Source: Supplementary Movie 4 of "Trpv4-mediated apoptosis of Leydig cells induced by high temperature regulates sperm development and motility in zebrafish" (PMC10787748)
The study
The authors keep adult male zebrafish in warm water (34 °C, against 29 °C as control) and examine the testis, the sperm and the offspring. They compare normal fish with mutants lacking Trpv4, a temperature-sensitive ion channel (8 bp CRISPR deletion in exon 2, causing a frameshift and premature stop).

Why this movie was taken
It is one of four representative sperm movies, covering normal and mutant fish at each temperature. This one is Trpv4 -/-, 34 °C; males in this experiment were exposed for 1 day. Testes were diluted in fetal bovine serum and sperm activated with breeding water just before recording. Phase-contrast images were taken with a 10x objective for 3 s at 300 frames per second on a cell motion system; the movie's playback speed is not stated. The colours are a computed motion map, not a fluorescent marker: red is high motility, light blue low. The paper does not explain the purple. Single panel; no clock or scale bar.

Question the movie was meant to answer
How do sperm from Trpv4-mutant males kept at 34 °C move, compared with the other three conditions?

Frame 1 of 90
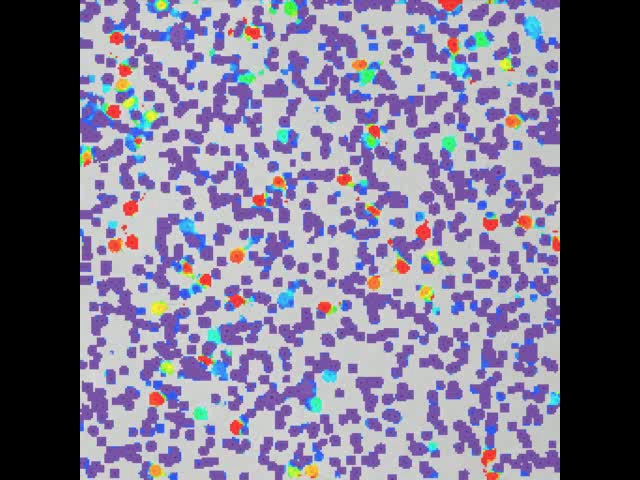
The system is a suspension of zebrafish testis cells just switched on by fresh water. A fish sperm has a small head, a short mitochondrial midpiece and a flagellum whose dynein motors burn ATP to bend the axoneme. It stays quiet in the isotonic testis; in other work, the osmotic drop at spawning changes membrane potential and calcium, starting a swim that lasts a few minutes at most [PMC4749565]. Trpv4, a calcium-permeable channel sensitive to warmth and osmotic swelling, could act in the sperm or earlier in the testis. This male lacks it and spent a day at 34 °C, so the movie probes how his sperm swim after heat without the channel.

Activation looks very uneven: several dozen scattered sites score medium to high on the motility map, while most of the roughly one thousand patches fall in the unexplained category, probably cells with little or no motion. Some may be sperm that failed to activate or have already run down, others immature germ or somatic cells from the dispersed testis. Small high-motion specks trail a few active bodies, perhaps beating flagella. One frame cannot separate swimming from beating in place or drift, and the effects of heat and mutation require the other three conditions.

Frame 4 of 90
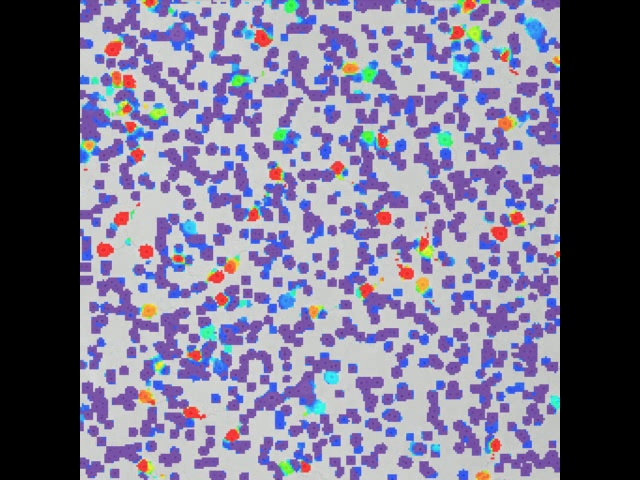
The activated sperm are truly swimming: their flagella push the heads forward about one map-patch width, each on its own heading. Two neighbours swim directly apart, and others nearby follow different courses, so bulk flow cannot explain it. Behind those two, fine phase-contrast lines with motion specks run back from the heads. This supports the earlier guess that specks mark beating flagella, with dynein-driven bends thrusting the head away from the tail.

Most unexplained-category patches hold their positions, many around a small dark body, which strengthens the view that these cells are essentially immotile. A few light-blue cells barely shift, perhaps weakly beating or being nudged. Scores of individual swimmers rise and fall within this interval, probably following momentary speed rather than lasting changes in sperm state.

So some Trpv4-lacking sperm retain a working motor and water-triggered activation after the warm day. Whether heat or mutation reduced their number or speed remains open.

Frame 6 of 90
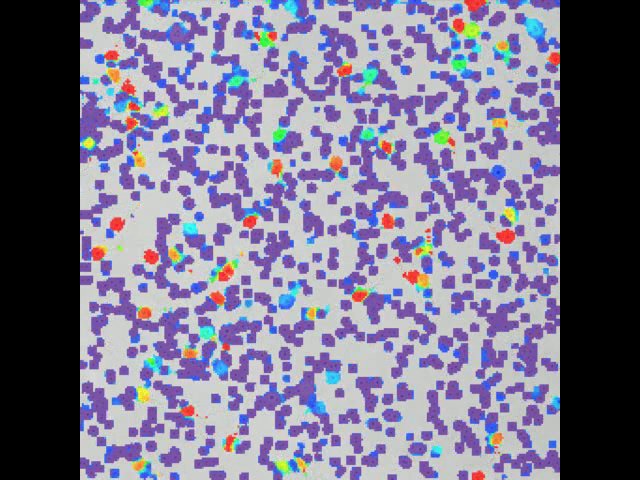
The fastest sperm keep swimming and roughly hold their headings, so the dynein-driven wave is giving sustained thrust. The two neighbours seen parting earlier are farther apart, and other high scorers again advance by up to about half a patch width, in several directions, past cells that stay put.

The motor's output is graded. Some middle scorers barely move: one in the central area holds its place, and a few others shift only slightly while thin motion streaks extend from their bodies, probably beating flagella. These flagella may be bending without useful thrust because of a weak or irregular beat, or because the cell is stuck to the glass or to a neighbour. Other work links such weak beating to low ATP or poor activation, but nothing here tells these apart.

Two swimmers now share one patch, probably passing close together rather than binding. Individual scores still fluctuate, so I see no sign yet of the population running down.

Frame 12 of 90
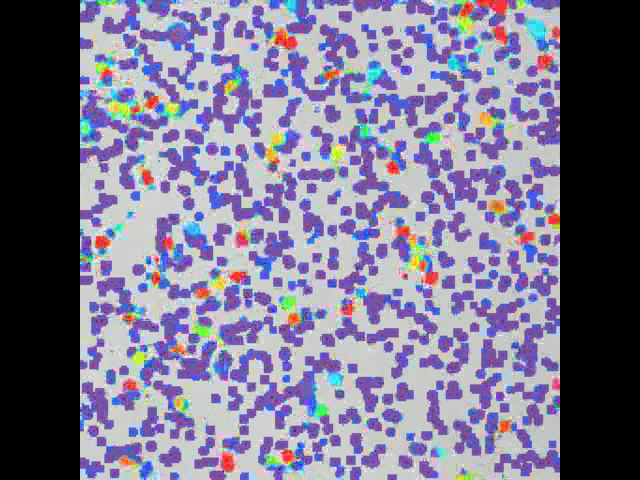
The faster sperm keep making headway, so the flagella are delivering sustained thrust rather than single kicks. Several advance one to two patch widths on separate courses among cells that hold their places. One, swimming through an open area, leaves small motion marks behind it, but these do not keep pace with its head: one stays where it was and another looks like a slow low scorer it has just passed, so here they are no evidence of a flagellum. The elongated patch shared by two swimmers has divided into separate scorers, which fits a close pass rather than binding.

Crowding now complicates the scores. A nearly stationary low scorer rises to a middle score as a swimmer comes alongside, probably because it is jostled or the map blends neighbouring motion, though its own flagellum could have strengthened. Another cell rises with little displacement and no obvious swimmer beside it, perhaps a stronger beat without progress. Near one large immotile aggregate, several swimmers converge and individual paths become unreadable.

I see no population-wide loss of motility.

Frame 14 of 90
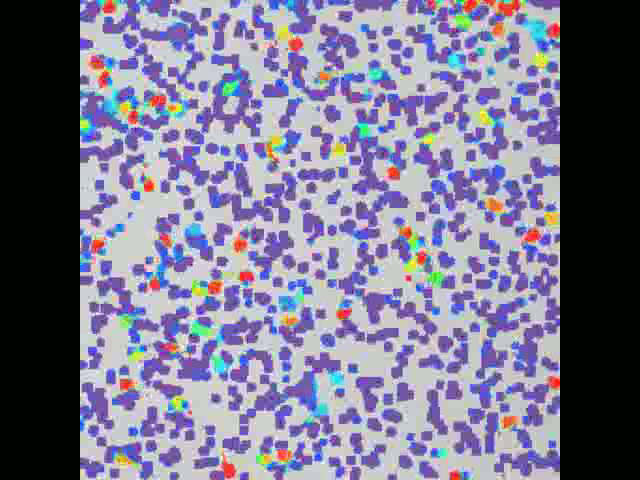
The sperm's motor output rises and falls cell by cell while the swimmers as a whole keep going. Most top scorers make another short advance, typically about half a patch width, on independent headings. One pair that had been side by side opens a gap. A swimmer near the lower edge has a thin motion streak running straight back from its head, which could be a beating flagellum or video residue from its previous position.

Several cells drop from high or middle scores to lower ones with little displacement, including one beside the ring-shaped immotile cluster and one beside the large aggregate. Their beats may have weakened briefly, but movement toward or away from the focal plane could do the same. Others rise, including one near the lower edge, so this is not synchronous exhaustion of ATP. Near the lower left, two scorers seem to trade places, either crossing paths or exchanging scores.

The immotile majority stays put, with no clear sign of late activation.

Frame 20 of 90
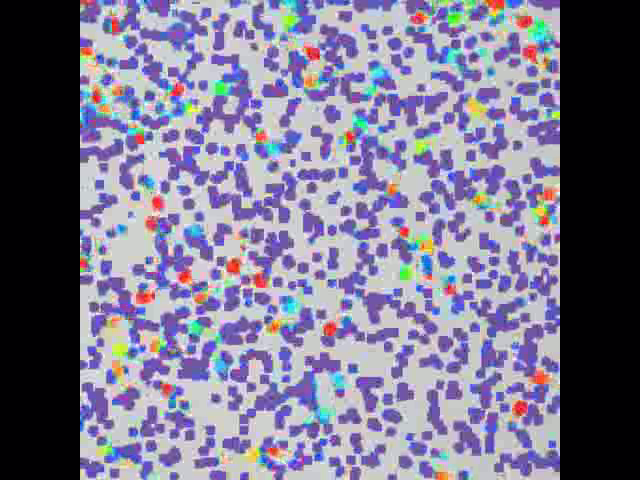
The faster sperm keep swimming under steady flagellar thrust, most gaining about a patch width on their own headings. Left of centre, two fast swimmers approach from opposite directions past the same stationary cells, which only self-propulsion can explain. Many courses bend only gently, but some turn clearly: one left of centre swings from heading down toward heading sideways. Beating is therefore probably near-symmetric in some sperm and lopsided in others, or the turning ones are steered by nearby surfaces.

Sperm also seem to influence each other's scores. Above centre, an elongated middle-to-high scorer resolves into a fast swimmer that pulls away and a slow companion, whose score then falls to low. The companion was probably being jostled, or had its score blended with its neighbour's, as suspected earlier, although its own beat could have weakened. Other falls need another cause: one swimmer right of centre drops slightly in score yet still advances, perhaps a momentary slowing or a change of depth.

The middle scorer beside the ring-shaped cluster creeps forward by about half a patch width, so it is a slow swimmer rather than a tethered one. The immotile majority is unchanged, and there is no sign of collective exhaustion.

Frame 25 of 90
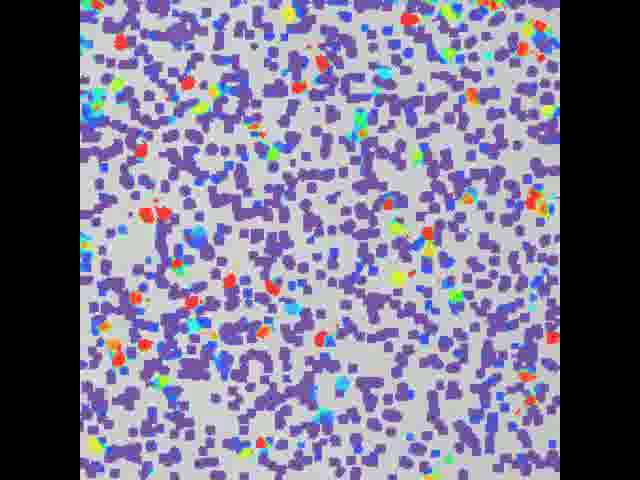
The two sperm that were closing from opposite directions left of centre meet and slip past one another: they now lie side by side with a narrow gap, and both keep the top score. Neither stalls or sticks, so each flagellum probably sustained its thrust through the encounter. Above centre, two other fast swimmers that were nearly in line offset in opposite directions, and most remaining fast cells advance about half to one patch width.

Individual output still varies. Two swimmers right of centre fall from high to middle scores yet keep moving a little, while a neighbour rises. The crowded group near the upper left loses several high scorers, either through weaker beating or because swimmers left or changed depth. The immotile majority stays put.

Many fine streaks disappear together while heads keep swimming, so most streaks are probably video residue; only specks that keep pace behind moving heads are good candidates for flagella.

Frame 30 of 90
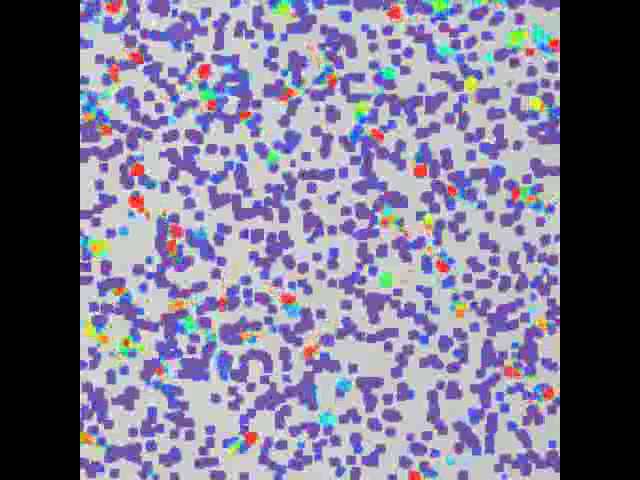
The paired sperm left of centre complete their encounter and swim off, so the pass was not binding. One heads away up the clearing, while the other continues along the column of immotile cells toward a third swimmer coming the opposite way. Both keep high scores through most of this, so their axonemes probably kept working after near contact. Elsewhere, most fast cells again gain about half to one patch width on separate headings.

Above centre, a fast swimmer leaves the slow companion it had seemed joined to, and the companion's score rises instead of falling. Its signal is therefore not just borrowed from a neighbour; it is probably beating itself, with little progress. A cell right of centre climbs from a middle to a high score while advancing, whereas two at the lower left converge and lose score, either from hindered beating or confused tracking.

The return of streaks behind many heads at once keeps them doubtful as flagella. I see no collective slowing.

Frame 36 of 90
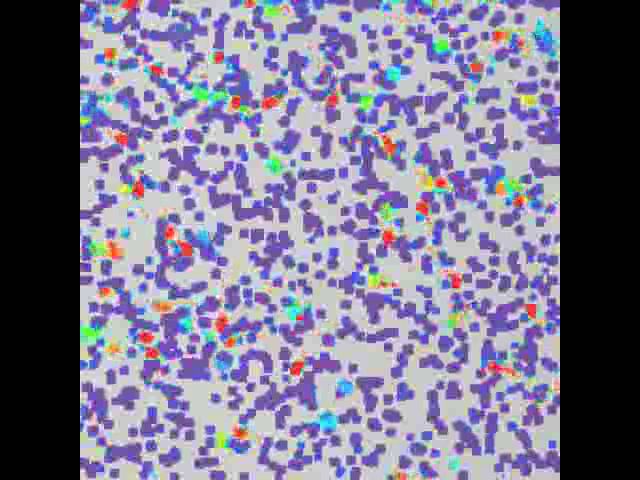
The fast sperm keep up their thrust through repeated close encounters. Left of centre, the swimmer that went down the column of immotile cells and the one opposing it briefly merge, then separate on opposite sides, still top-scoring. The sperm heading up the clearing is now meeting another coming down. Neither meeting shows lasting attachment so far.

Right of centre, two sperm converge on a third that barely advances and falls to a middle score. One of the two rises to a high score on the way, so crowding does not slow every cell alike. Nearby, a joined pair opens: one swims off fast, while its slow companion drops in score.

Speed also fluctuates within cells. One swimmer above centre dips and recovers while advancing, and the pair at the lower left regains score, so its earlier fall was not exhaustion. Brief changes in beating, depth or tracking could explain this. Near the upper right, another sperm rises to high motility as it advances. The immotile majority and the near-stationary light-blue cells are unchanged.

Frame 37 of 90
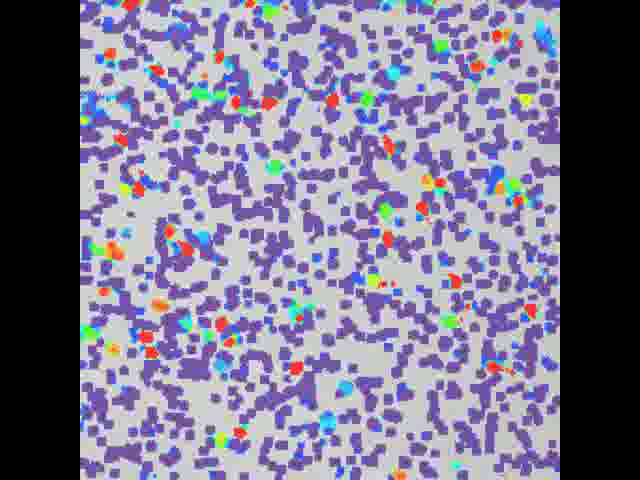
The sperm have not advanced in this step: fast, slow and immotile cells all hold their places, because this image repeats the previous position with a sharper picture. If the movie's three seconds are carried by its 45 or so distinct images, each new position comes about 67 ms after the last, enough time for several flagellar beats at rates typical of fish sperm. This step therefore says nothing about fatigue, late activation or beating.

Many fine streaks vanish in the refresh, which supports treating them as video residue. A few specks remain beside active cells, including a middle scorer right of centre; only later movement can show whether they belong to its tail.

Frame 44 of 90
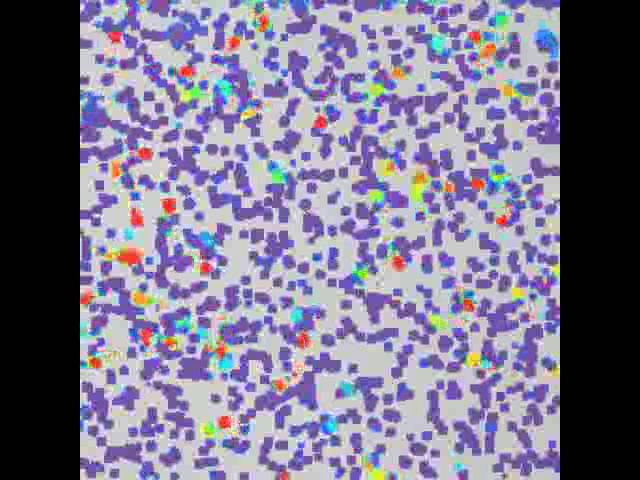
The sperm that met in the clearing left of centre have passed and swum apart, one continuing up and the other down. Both score high, so this encounter, like the earlier ones, probably involved neither binding nor lasting loss of thrust. Other fast sperm advance about one or two patch widths on separate headings.

Crowding has less uniform results. Of the trio right of centre, the converging swimmer drops to a middle score and makes limited headway, while one sperm leaves alone, although crossing paths blur identities. To their right, a tight group opens and two fast swimmers leave a slower cell behind.

Below centre, a fast sperm emerges from a nearly stationary scorer, whose score then falls to low, so the motion there probably belonged to the passing swimmer. Specks keep pace behind an advancing middle scorer right of centre, supporting a beating tail; it swims up against a group of immotile cells and its score begins to fall. Several sperm lose score while advancing; the immotile majority stays put, with no collective stop.

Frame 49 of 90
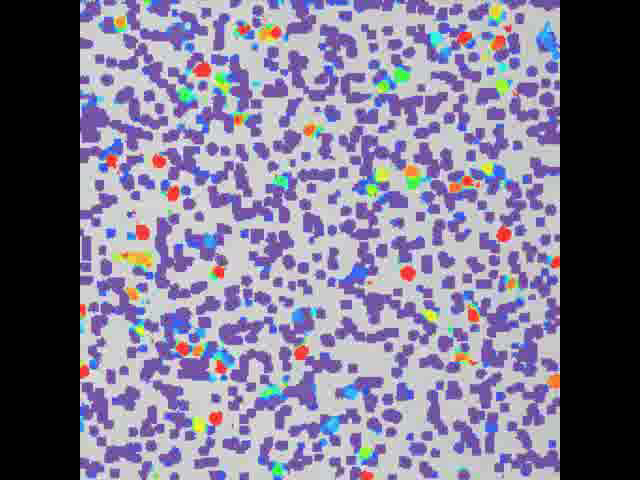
The faster sperm keep swimming on separate headings, so the flagella are still giving directed thrust. Left of centre, the two that had passed in the clearing draw farther apart, both top-scoring, with no sign of lasting attachment. Right of centre, two other fast sperm now close on each other head-on.

Score and progress can part company beside immotile cells. A fast sperm drops to a low score as it runs along the large aggregate, yet still gains close to a patch width, so the map is probably averaging it with the still cells rather than showing a failed beat. Near the centre the opposite happens: the middle scorer that had swum up against a group of immotile cells falls to low and holds its place, probably caught by contact. A swimmer above centre loses only some score while still advancing, and a high scorer near the upper right declines with little displacement. Others hold steady, so this is not collective exhaustion. The immotile majority stays put.

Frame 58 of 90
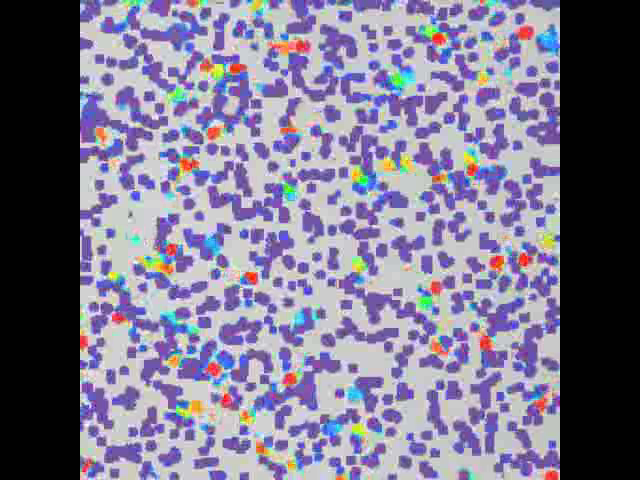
The fast sperm keep delivering thrust through close meetings, with only brief changes in measured motility. The two right of centre that had been closing head-on now lie level with a gap between them, both top-scoring. Left of the ring-shaped cluster, another pair merges at a reduced score, then separates, probably having crossed; the mixed signal could reflect hindered beating or the map averaging two cells. Just beside them, a sperm swims away while its light-blue neighbour stays put, so that neighbour is not being towed.

The sperm that had scored low beside the large aggregate regains a high score as it clears it, so that fall was not exhaustion or capture. Farther left, a middle scorer also dips, then rises as it advances.

Near the centre, the cell that had halted against immotile neighbours stays low for several updates, then abruptly reaches a middle-to-high score and starts to edge away on a new heading. If it is one cell, this was a brief attachment or pause of roughly a third of a second, and its motor recovered; a second sperm entering focus could look alike.

The immotile majority stays put, and no collective rundown is visible.

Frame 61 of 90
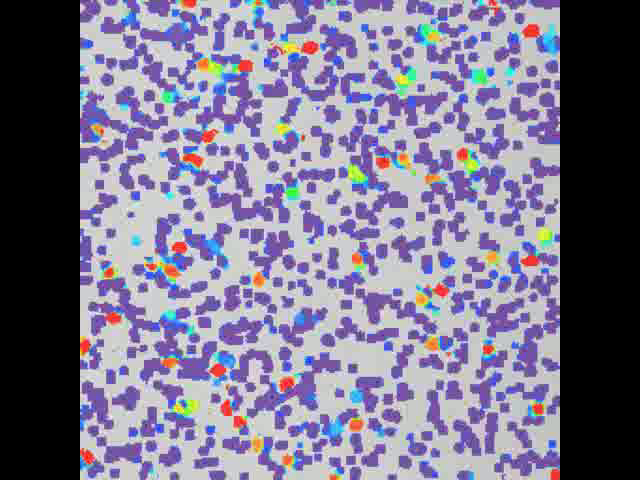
The fast sperm keep delivering directed thrust, most advancing roughly half to one patch width on separate headings during what is effectively one position update. The two that met head-on right of centre now have a wider gap between them, so the meeting left no lasting attachment. One keeps its high score while the other falls to a middle score yet still moves, perhaps because its beat weakened or its depth changed.

Motor output again shifts in both directions. Left of centre, a swimmer loses some score while still making headway, and near the upper right another drops to low with little displacement. Above centre, one of two sperm on similar courses rises to high as it advances, and two below centre rise almost in place, consistent with stronger beating that gives little progress, or passing motion in the map. Near the lower left, two high scorers converge without visibly stalling.

The immotile majority holds its place, giving no sign of late activation or shared exhaustion.

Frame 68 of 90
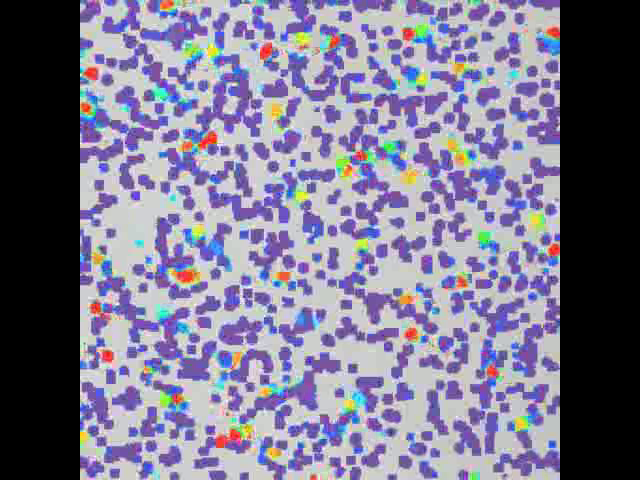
The faster sperm still turn flagellar beating into steady headway, most gaining half to nearly two patch widths. The head-on pair right of centre keeps separating in opposite directions. Its middle scorer still makes good progress, so its lower score did not mean failing thrust.

Close contact has mixed effects. Above the clearing left of centre, two high scorers fuse into one patch and come apart again, without lasting attachment, though I cannot tell crossing from rebound. At the lower left, three sperm crowd together; two stay high, while the slower third falls to a middle score, perhaps hindered. A swimmer running along the large aggregate loses score, then partly regains it as it leaves, consistent with brief drag or blended motion.

Several cells elsewhere dip while still advancing, and others rise, so I see no clear rundown. Fish sperm in fresh water stay motile for up to a few minutes [PMC4749565], so a 3 s recording could hardly reveal exhaustion anyway. The immotile majority is unchanged.

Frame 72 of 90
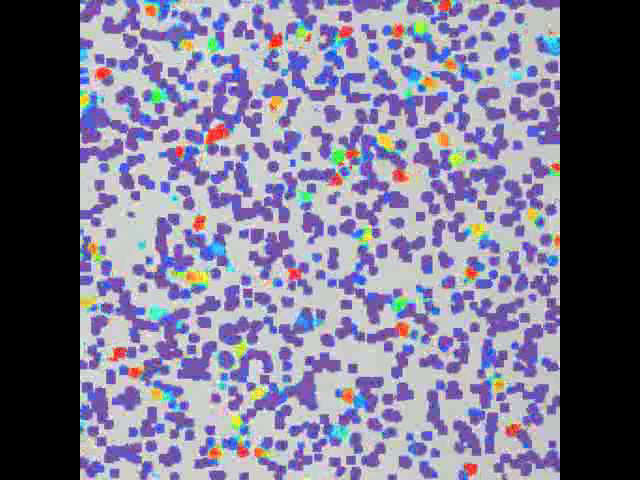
The crowded sperm disperse under their own thrust, so these groups behave as passing traffic rather than bound clusters. At the lower left, the knot of three opens: two high scorers swim away downward and the third moves up. Its score seems to rise briefly, then falls again outside the crowd, so hindrance alone probably did not set its lower score, though crossing paths leave identities uncertain. The pair above the clearing draws farther apart in opposite directions, both ending high.

Right of centre, a fast sperm reaches a nearly stationary low scorer, dips beside it and regains a high score, while another swims clear. The dip fits brief drag or blended motion, not failing ATP supply. Elsewhere, some advancing cells rise and others fall.

Many patches of the immotile majority shift slightly in score together without moving, more likely a map or video refresh than late activation. I see no collective rundown.

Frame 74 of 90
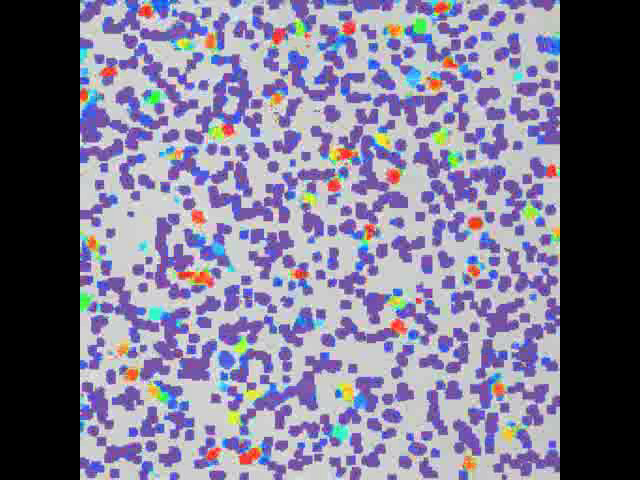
The fast sperm keep converting flagellar beating into headway, each gaining up to about half a patch width on its own heading in what is effectively one position update. Left of the upper centre, a large high-scoring patch resolves into a sperm that still scores high and a neighbour at a middle score, probably two cells that had been passing or touching and whose motion was pooled.

The reverse happens above centre, where a fast sperm and a low scorer join into one patch and the low scorer's signal vanishes into it. Its apparent rise is therefore probably blended motion or jostling, not renewed beating. Near the lower edge, one of the sperm that left the knot runs into another swimmer arriving from the opposite side; their patches merge, both still high.

Right of centre, a middle scorer rises to high with a short advance and no obvious fast neighbour, consistent with a stronger beat. Several swimmers near the lower right and lower left lose score while still moving. The immotile majority holds its place, so output keeps fluctuating cell by cell without collective rundown.

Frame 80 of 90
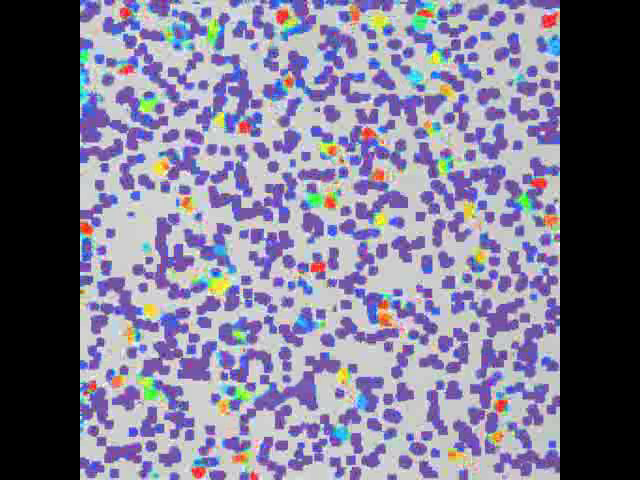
The fast sperm again meet, pass and swim on under their own thrust. At the lower edge, the two that had merged come apart: one heads downward still at a high score, while the other dips to a middle score and then partly recovers. Left of the upper centre, the pair that had just become distinguishable opens a clear gap, supporting two passing cells rather than one. The slower briefly reaches a high score before returning to middle, so its beat may have strengthened, or the map pooled their motion.

Near the centre, a fast sperm advances more than a patch width with specks following it, plausibly its beating flagellum. Just above, another descends beside a slow cell whose score dips, then rises as it arrives, again suspicious for jostling or blending. Farther up, a middle scorer drops to low, then climbs to high while advancing, arguing against irreversible fatigue. The elongated scorer left of centre shortens and falls to middle. The immotile majority is unchanged.

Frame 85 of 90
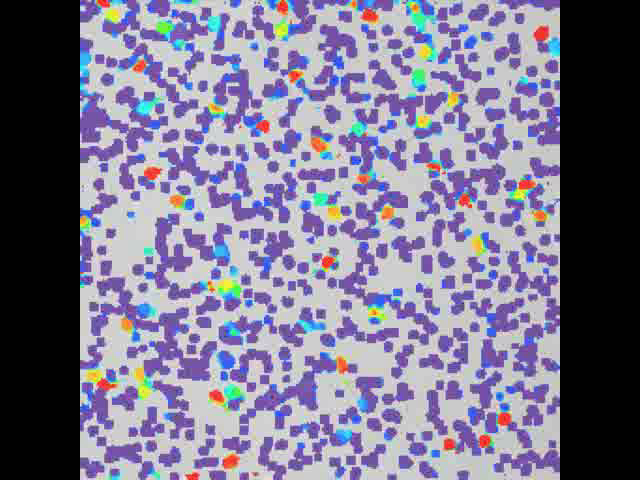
The fast sperm keep swimming under their own thrust, and their output again moves both ways. At the lower right, three sperm advance on separate headings and all end with high scores, two after a dip. Near the right edge, a fast swimmer closes on a slower cell whose score dips, then rises on contact, probably blended motion or jostling. Near the centre, the swimmer that had come down beside a slow cell moves on, and the slow cell drops to low, supporting the same reading, although the swimmer also falls to middle.

Other losses involve no fast neighbour. Above centre, a high scorer falls stepwise to low while passing still cells, yet gains more than half a patch width, so it is at most slowed and its score is probably pulled down by its surroundings or a change of depth. At the left, a middle scorer fades to low almost in place, where a weaker beat is the likelier reading. Other cells rise while advancing, so this is not shared ATP exhaustion. The immotile majority is unchanged.

